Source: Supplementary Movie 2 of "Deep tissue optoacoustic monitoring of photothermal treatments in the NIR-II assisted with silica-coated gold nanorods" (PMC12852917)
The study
The authors make silica-coated gold nanorods (AuNRs) that absorb at 1064 nm, and test optoacoustic (OA) imaging, in which pulsed light produces ultrasound, as a way to follow laser heating assisted by these particles.

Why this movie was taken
It is the higher-power laser test in tissue. A subcutaneous U-87 MG human glioma in an athymic nude mouse was injected with AuNRs after euthanasia, then exposed to a continuous-wave (CW) laser (1064 nm, 16 W/cm2) during OA imaging. It is a single 3D rendering in a wire box; the viewpoint may turn during the animation. Dark red to yellow: normalised OA intensity at 800 nm. Blue to yellow-green: normalised change (Δ) in OA intensity of the AuNRs. OA signal depends on light absorption, local light level and temperature. The "CW laser" label is at top right. The printed clock runs from 0 min 00 sec to 1 min 59 sec. Scale bar 2 mm.

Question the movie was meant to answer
Does the AuNR-related OA signal change in strength or pattern during high-power laser exposure, and if so where and when?

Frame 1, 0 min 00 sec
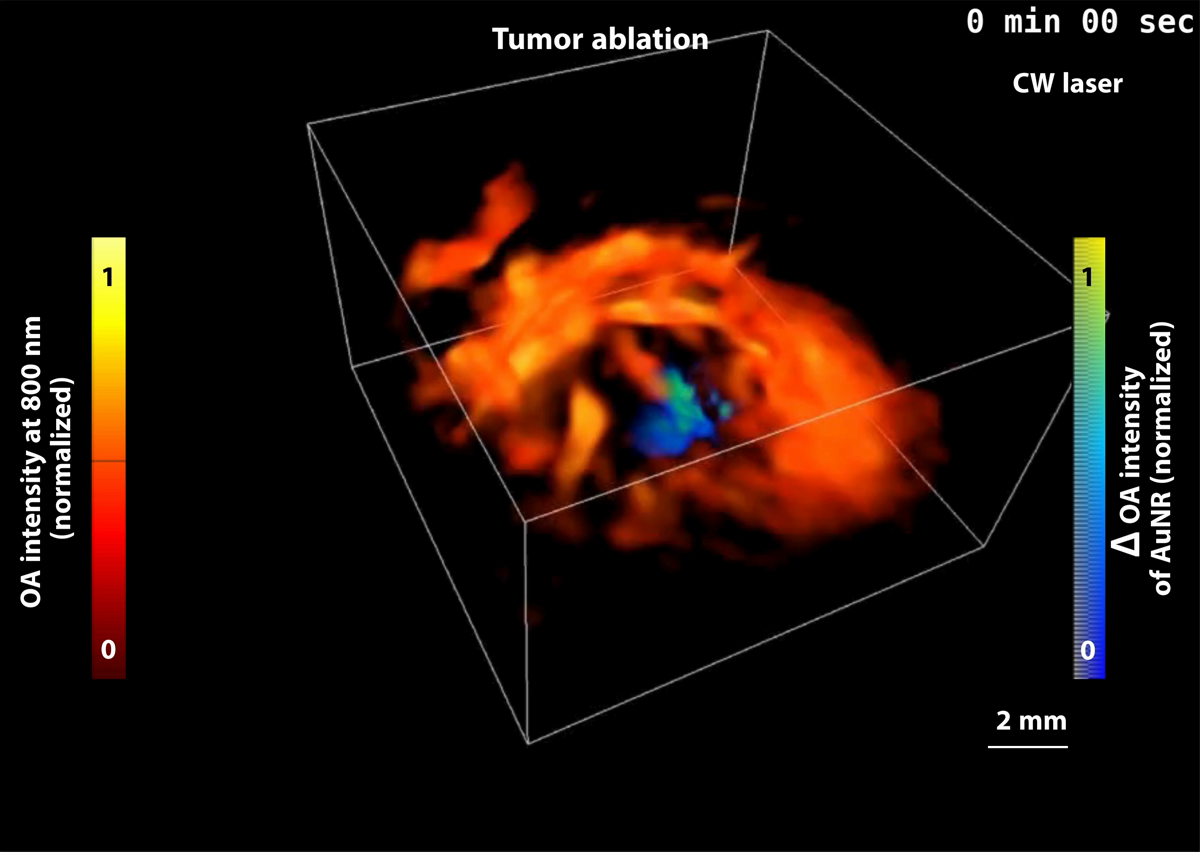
This is a human glioma graft under the skin of a dead mouse, loaded with gold nanorods that turn 1064 nm light into heat. At 800 nm, residual blood is probably the main absorber, since oxy- and deoxyhaemoglobin absorb about equally there, so the signal should mostly map blood-containing tissue. That tissue forms a broken shell with brighter, vessel-like bands around a cavity of weak signal. The weak core could be poorly vascularised or necrotic tumour, or simply receive less light; this view cannot separate these.

The AuNR-related signal sits inside that core as a compact deposit about 2 to 3 mm across, mostly low on its scale, with a mid-level ridge and a few small satellites. This patchiness suggests that the injected particles spread unevenly, although uneven light could contribute.

With circulation stopped, blood flow can neither carry heat away nor clear particles, and living cells cannot mount a stress response. Heat should leave mainly by conduction. In other work, warming water-rich tissue strengthens OA signal by roughly 2.7% per degree, whereas coagulation alters absorption and scattering (PMC5575057), and overheated nanorods can reshape and lose absorption (PMC7825532). The experiment asks which changes appear here. A CW laser label is printed but no beam is drawn, so this may be the tumour before exposure.

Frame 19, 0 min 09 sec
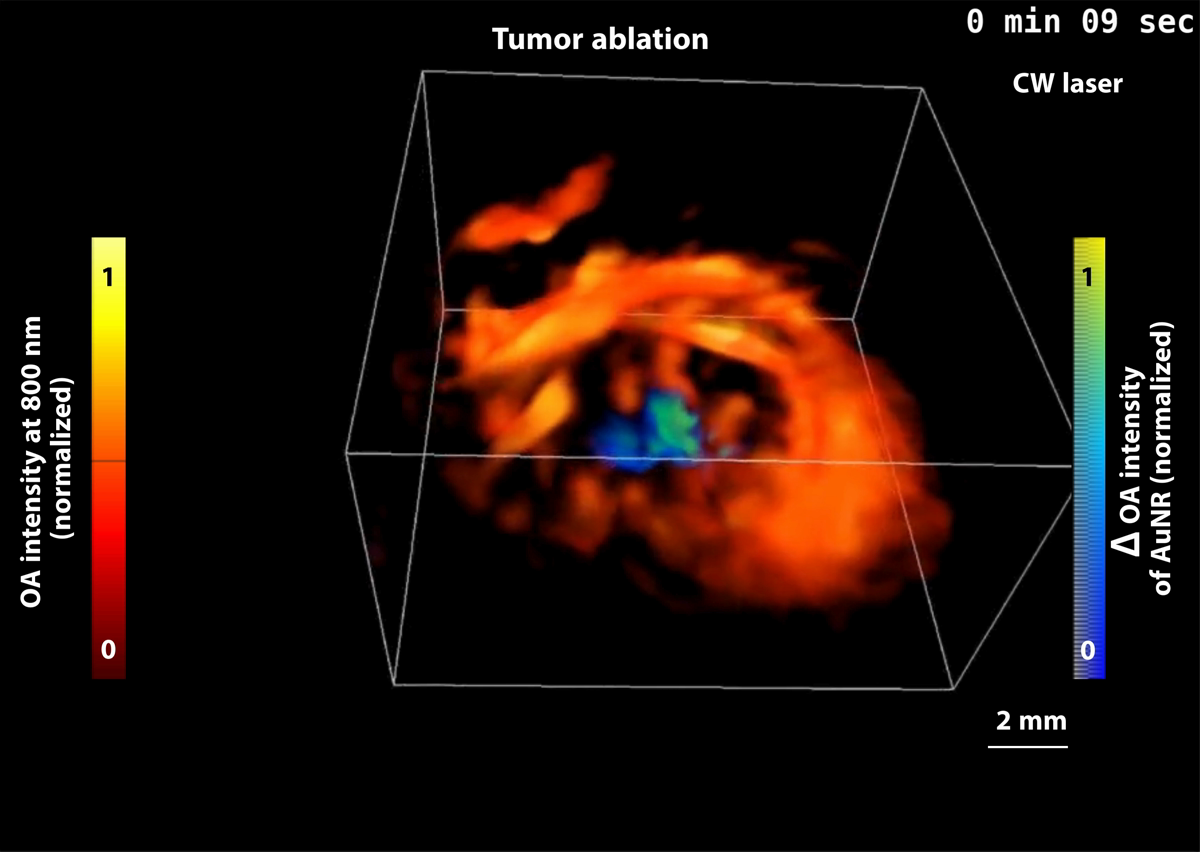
The nanorod-loaded core keeps a steady AuNR signal over the first nine seconds. No laser beam is drawn, so this is most simply an unheated baseline rather than early heating. The stronger ridge holds the same mid-level strength to within a few percent, the weaker part stays low, and the small satellites remain recognisable in the same cavity.

The deposit looks larger and more even as the view turns. That is probably a newly exposed face: in the companion movie of a heated tumour, a deposit whose first and last views match also appears to grow severalfold as the view turns. The new angle shows that the "ridge" is more of a lobe beside a weaker one, which supports uneven loading or illumination.

A steady signal is what intact, unheated nanorods should give, because neither their absorption nor the tissue temperature is being changed. The surrounding 800 nm shell also keeps its bands and gaps. Together they provide the reference against which heating can be judged.

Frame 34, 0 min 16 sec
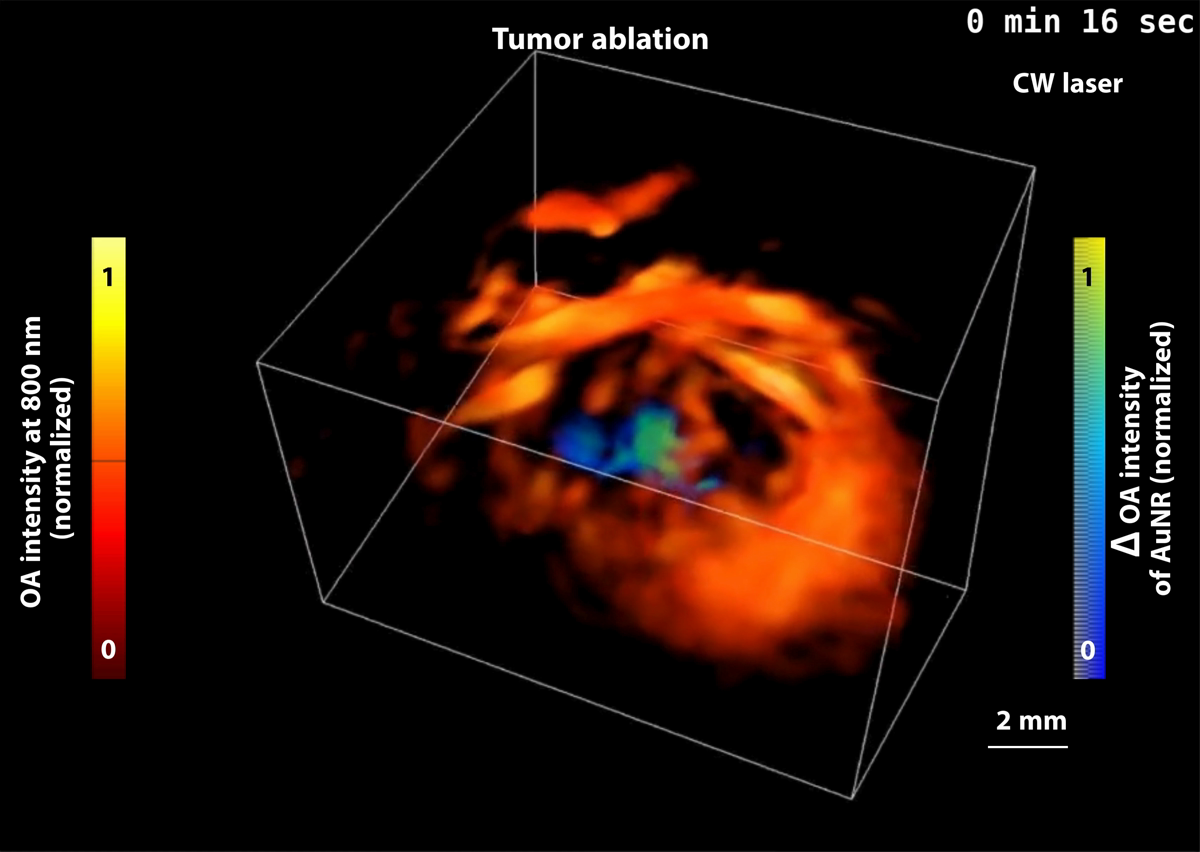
The gold nanorods show no real gain in AuNR signal by 16 seconds, and no beam is drawn yet, so the tumour still appears to be at baseline. The stronger lobe takes on a tint that resembles higher values, but its own signal does not rise with it. Instead, 800 nm tissue signal slides across and blends with it as the view turns. Where it is uncovered, the weaker lobe stays at the same low level.

Faint low-level signal becomes visible between the stronger lobe and its satellite, and farther across the cavity. Sparse nanorods there may have been hidden behind tissue at earlier angles; nothing requires them to have moved or warmed.

The stable weaker lobe is the more useful reference because it is the less covered of the two. Any later rise there will be harder to blame on overlap. The 800 nm shell keeps its form, but it may be a fixed anatomical reference, so its stability says little about the tissue's condition.

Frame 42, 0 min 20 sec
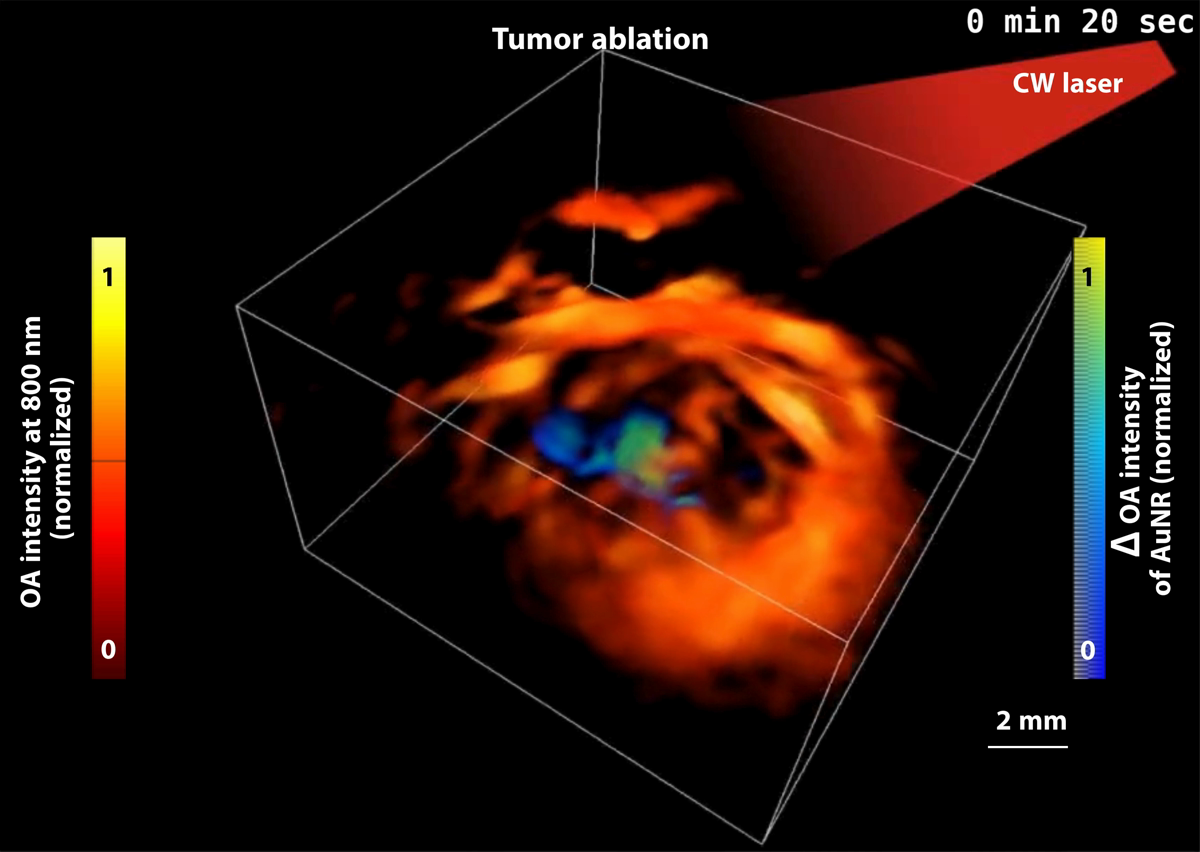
The tumour is probably only now starting to be heated: a drawn beam first appears beside the CW laser label at 20 seconds, pointing toward the graft. The first 20 seconds therefore serve as an unheated baseline, and the persistence of signal so far says nothing yet about nanorod heat stability.

The nanorods show no distinct step in AuNR signal as the beam appears. The stronger lobe stays mid-scale, with some 800 nm tissue signal blended into it, the weaker lobe stays low and the satellite remains in place. That is plausible after less than a second of exposure: absorbed light becomes heat almost at once, but tissue temperature takes time to build. If the nanorods stay intact, their signal should probably climb over the next seconds, first where loading and light are greatest.

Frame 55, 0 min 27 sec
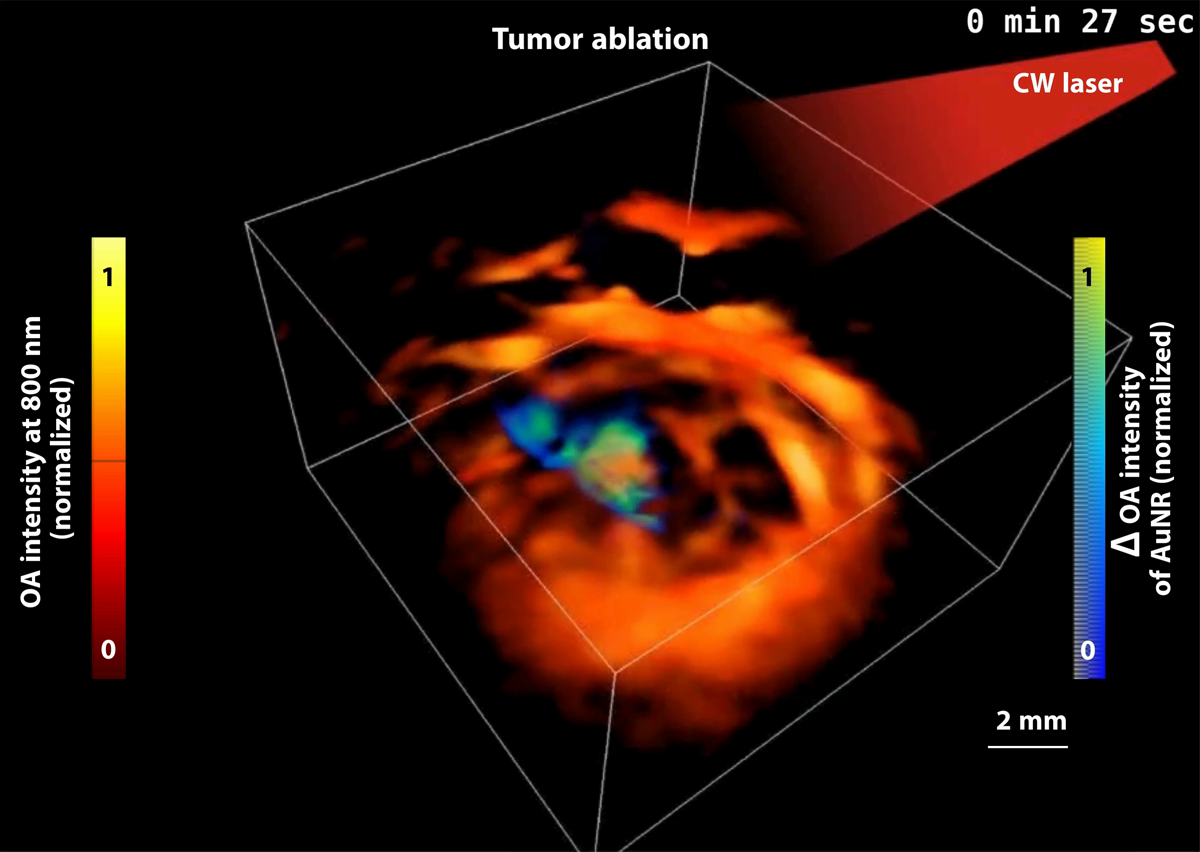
The nanorod-loaded tumour now appears to be warming: AuNR-related signal jumps in both lobes about four seconds after the beam appeared. From 20 to just before 24 seconds both lobes are flat. Then, within half a second, the weaker lobe's displayed strength rises by about 40% and the stronger lobe's by about 20%; by 25 seconds the gains are about 70% and 30%. A slower climb follows to 27 seconds. The view turns only slightly across the jump, so viewing angle cannot explain it.

Strongly absorbing nanorods should warm from the first moment of exposure, fastest at the start. Four flat seconds and then a jump therefore suggest that effective exposure began near 24 seconds, or that the displayed map is updated in steps; the drawn beam is only an approximate marker.

The weaker lobe brightens from its own centre, so its own particles are probably absorbing light and heating it, with conduction adding to this. Low-level signal also thickens around the deposit, as expected if warmed tissue crosses the display threshold without nanorods moving. Any loss of absorption is so far outweighed by the gain, but signal alone does not give temperature or show coagulation.

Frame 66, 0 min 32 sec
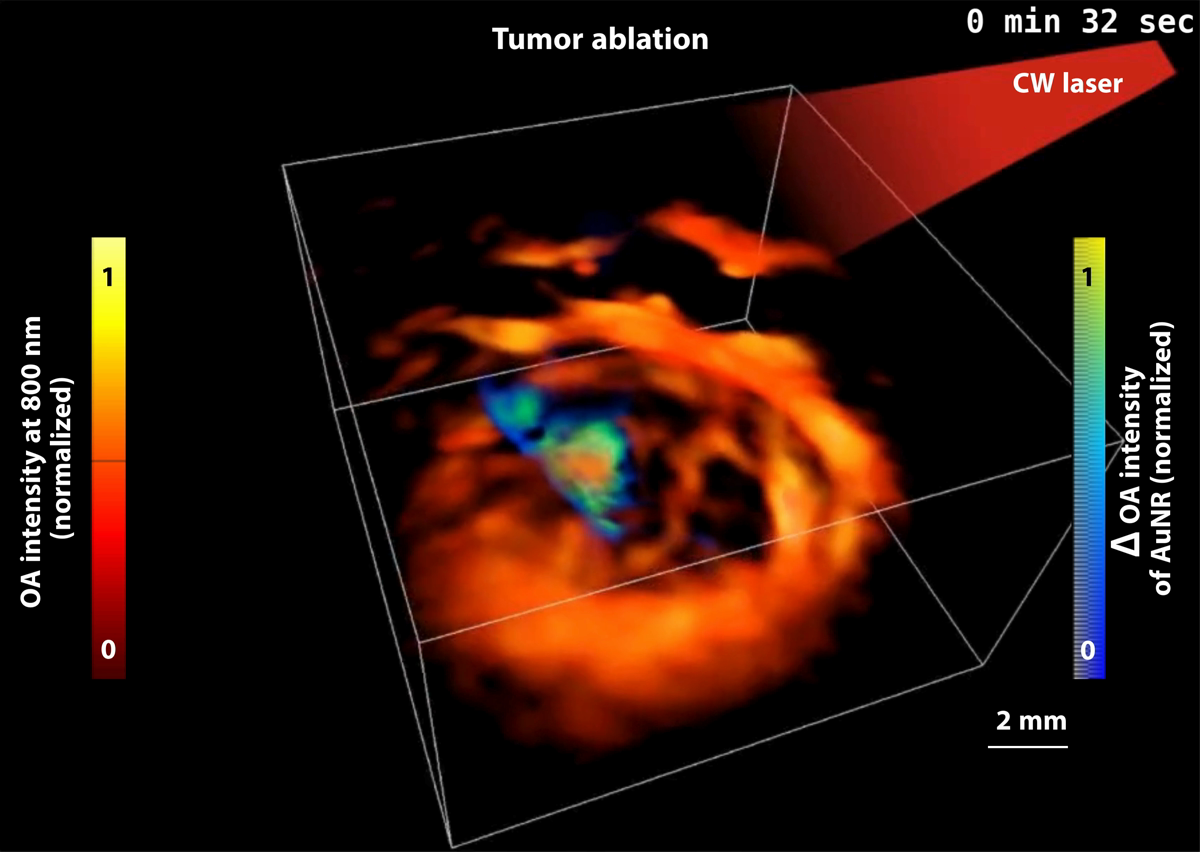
The nanorod-loaded tumour keeps warming, more slowly, 12 seconds after the beam appeared. The weaker lobe's centre, which tissue does not cover, gains roughly another 15 to 20% in displayed strength between 27 and 32 seconds, without a further jump. The stronger lobe keeps a high mid-scale rim, and low-level signal fills more of the gap between the lobes, although the turning view may expose some of it.

Slower gain would fit heat conduction into surrounding tissue increasingly offsetting absorption as the deposit warms. Conduction could also warm sparsely loaded tissue between the lobes enough to cross the display threshold. Alternatively, some nanorods may be starting to lose 1064 nm absorption, masking further warming; the signal cannot separate these.

A very faint AuNR-channel haze appears outside the shell among the outer tissue strands, growing from about 28 seconds. It was not evident there before the beam, so it may be superficial tissue warming where light enters, or a changing background.

The stronger lobe's middle increasingly resembles the 800 nm tissue signal. Because the two signals overlap there, this could be a blend in the rendering and is not evidence of tissue damage.

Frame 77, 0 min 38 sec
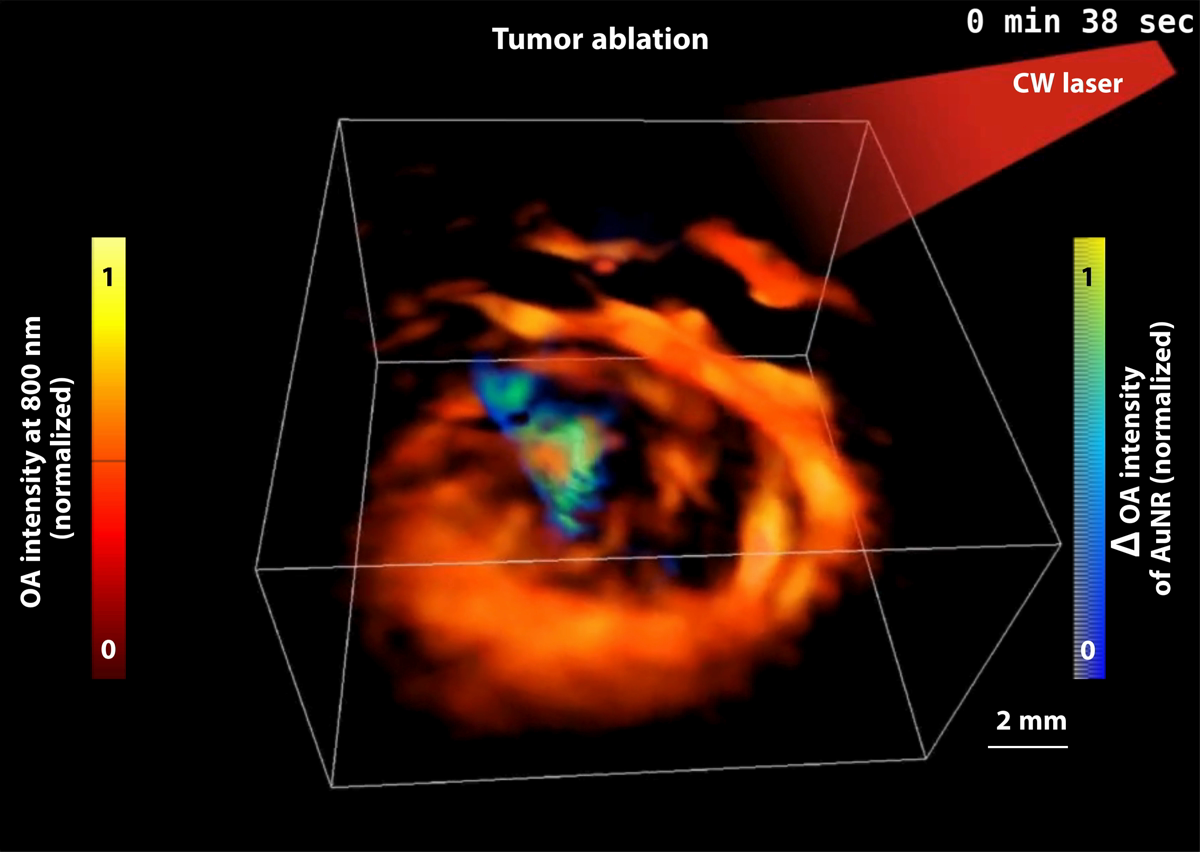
The nanorod-loaded tumour holds its raised AuNR signal 18 seconds after the beam appeared, with only a modest further gain in one part. The weaker lobe's centre changes little, while mid-level signal gradually extends along the stronger lobe's tapering end, where low values had been more prominent. That end may still be warming, through its own absorption and heat conducted from the denser part, but the view is still turning and could also expose more of its stronger face.

The near-plateau fits absorbed power being increasingly balanced by conduction into unloaded tissue, without blood flow to help. Slow nanorod reshaping could also hold the signal down, but no lobe visibly fades, so large net loss of absorption is unlikely so far.

The patch resembling 800 nm signal shifts across the stronger lobe and shrinks as the view turns. This favours overlapping tissue signal over a heat-damaged core. A faint low-level spot across the cavity becomes clearer, but rotation alone could reveal it, so it is not evidence of particle spread.

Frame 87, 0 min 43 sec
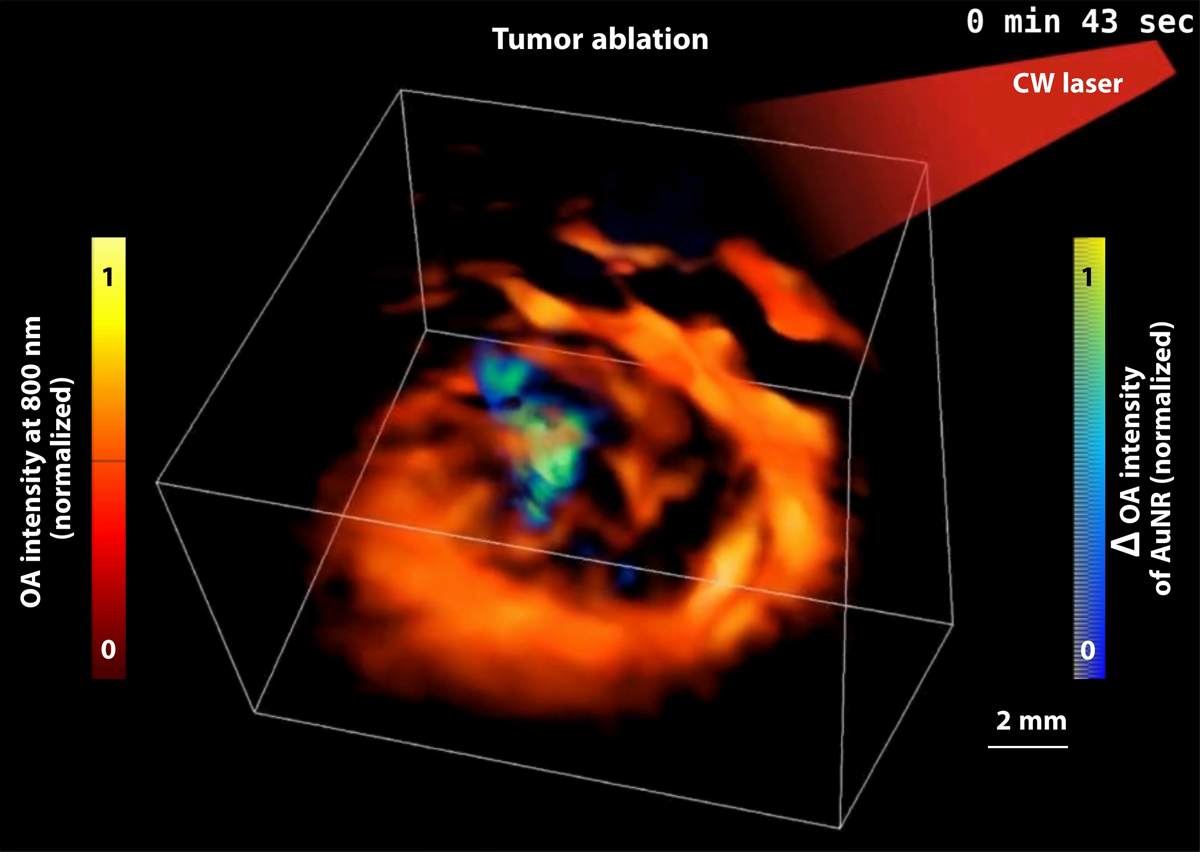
The nanorod-loaded tumour stays near its raised plateau 23 seconds into the apparent exposure, with possible slight further warming in the stronger lobe. Higher mid-scale AuNR signal fills more of that lobe's middle as the overlapping 800 nm patch recedes, but the view keeps turning and the two signals blend there, so the gain may be only apparent. The weaker lobe barely changes, which fits heat production and conductive loss nearing balance. Neither lobe shows the fading expected if extensive nanorod reshaping were outpacing warming.

Very weak signal becomes more visible in two places away from the deposit: a second small spot across the cavity, and a faint haze beyond the shell, among the outer tissue strands. Sparse nanorods or warmed native absorbers could lift these regions just above the display threshold. Rotation or background variation could do the same, so they do not show that particles have spread. The 800 nm tissue still gives no independent evidence of coagulation.

